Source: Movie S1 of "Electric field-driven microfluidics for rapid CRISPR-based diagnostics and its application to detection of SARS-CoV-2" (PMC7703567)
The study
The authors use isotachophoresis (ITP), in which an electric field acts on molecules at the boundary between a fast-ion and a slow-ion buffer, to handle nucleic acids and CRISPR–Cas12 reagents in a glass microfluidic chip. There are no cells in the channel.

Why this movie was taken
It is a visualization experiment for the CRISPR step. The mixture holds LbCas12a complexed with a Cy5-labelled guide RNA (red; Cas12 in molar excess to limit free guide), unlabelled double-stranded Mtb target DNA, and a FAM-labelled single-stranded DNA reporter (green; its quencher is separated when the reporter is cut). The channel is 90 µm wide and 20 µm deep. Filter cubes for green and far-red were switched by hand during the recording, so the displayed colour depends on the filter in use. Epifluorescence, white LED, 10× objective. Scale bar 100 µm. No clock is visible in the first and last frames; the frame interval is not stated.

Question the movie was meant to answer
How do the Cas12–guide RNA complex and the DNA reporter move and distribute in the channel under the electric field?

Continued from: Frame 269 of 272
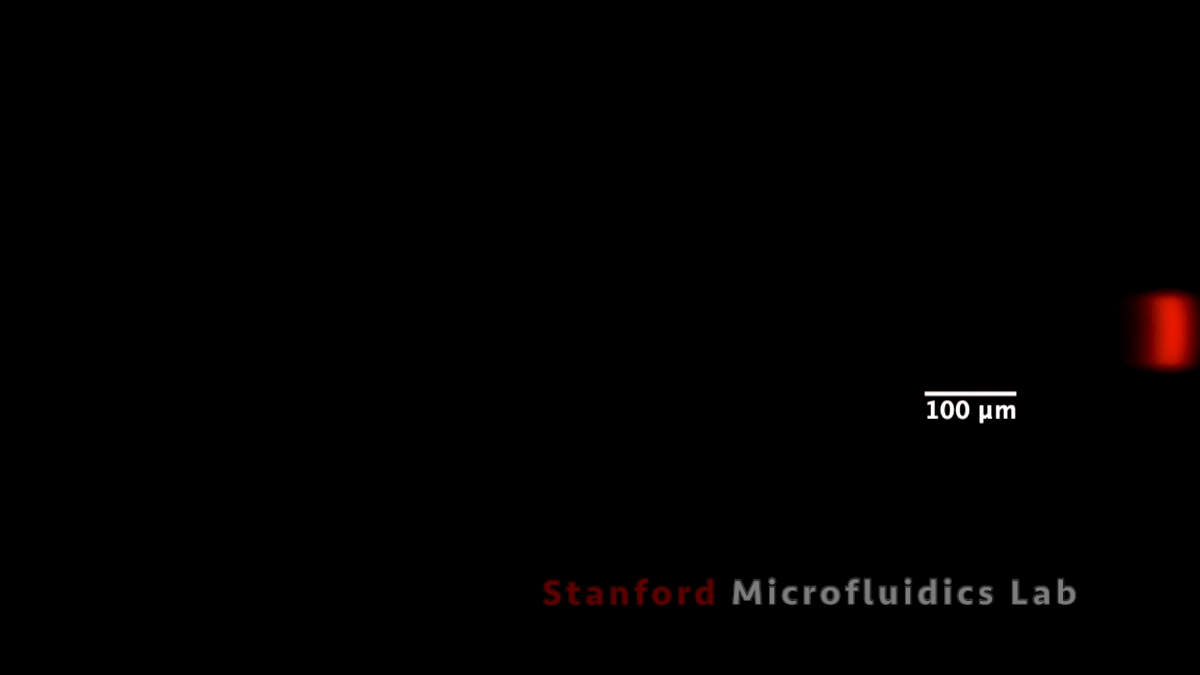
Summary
An electric field moves a boundary between fast and slow buffer ions, and nucleic acids of intermediate mobility collect there. Guide RNA, presumably still bound to Cas12a, was already focused at frame 1. The Cy5 packet then crossed about 1.1 mm by frame 269, averaging near 4 µm per frame, in equal 10 µm steps between repeated camera images; the unknown frame interval prevents conversion to physical speed. Cy5 was seen in frames 1–60, 116–160 and 226–269, and FAM reporter in frames 64–113 and 166–225, as the filters were switched.

The guide kept a bright core, a slightly bowed front and a softer trailing side. The reporter stayed compact and nearly symmetric. Neither zone visibly dispersed, so focusing balanced diffusion and flow. Abrupt losses of signal at the changes of view are best explained by filter switching, not chemistry. FAM shows that some dye was unquenched, probably through Cas12a cutting, but its slow rise and fall follow position in the field and reveal no cutting rate.

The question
The movie answers this partly. Guide RNA and reporter each travel as a compact zone spanning the channel, at equal speeds, as expected if one boundary carries both. Cy5 reappears within a few micrometres of the last FAM zone at frames 113–116 and 224–226, so the zones largely overlap, as the authors' legend on co-focusing states. They probably do not coincide exactly: the boundary should have moved on meanwhile, which puts the guide's peak about 15 µm or more behind the reporter's. The distributions differ too: guide falls off more slowly behind than ahead, while reporter is nearly symmetric. Because the two were never imaged together, an image shift between filters could explain the offset. Cy5 marks guide, not protein, so Cas12a's presence is inferred.

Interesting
1. The guide's peak probably lags the reporter's by about 15 µm. Both FAM-to-Cy5 switches show this shortfall (frames 113–116, 224–226), and both Cy5-to-FAM switches jump forward (60–64, 160–166), which one lag plus lost time explains. Lower mobility of the Cas12a complex is a guess. Confidence is moderate; simultaneous two-colour imaging, with beads to register the filters, would test it.

2. FAM shows no rise beyond what illumination explains: it brightens about 15% toward mid-field and falls beyond it (frames 64–223). In the authors' companion SARS-CoV-2 movies, the focused FAM peak brightens strongly over five minutes with the positive control and hardly at all with the negative control. Here the imaging may be too short, or cutting may have finished earlier. A no-target control with fixed exposure and illumination correction would separate these.

3. The guide's peak bows forward by 3–4 µm at mid-channel, even when unsaturated (frames 241–269), while the reporter's bows less. Recirculating flow could bend the zone, with faster diffusion straightening the reporter. Confidence is moderate for the curvature, low for the cause. Suppressing electroosmosis with a wall coating, or tracking beads, would test it.

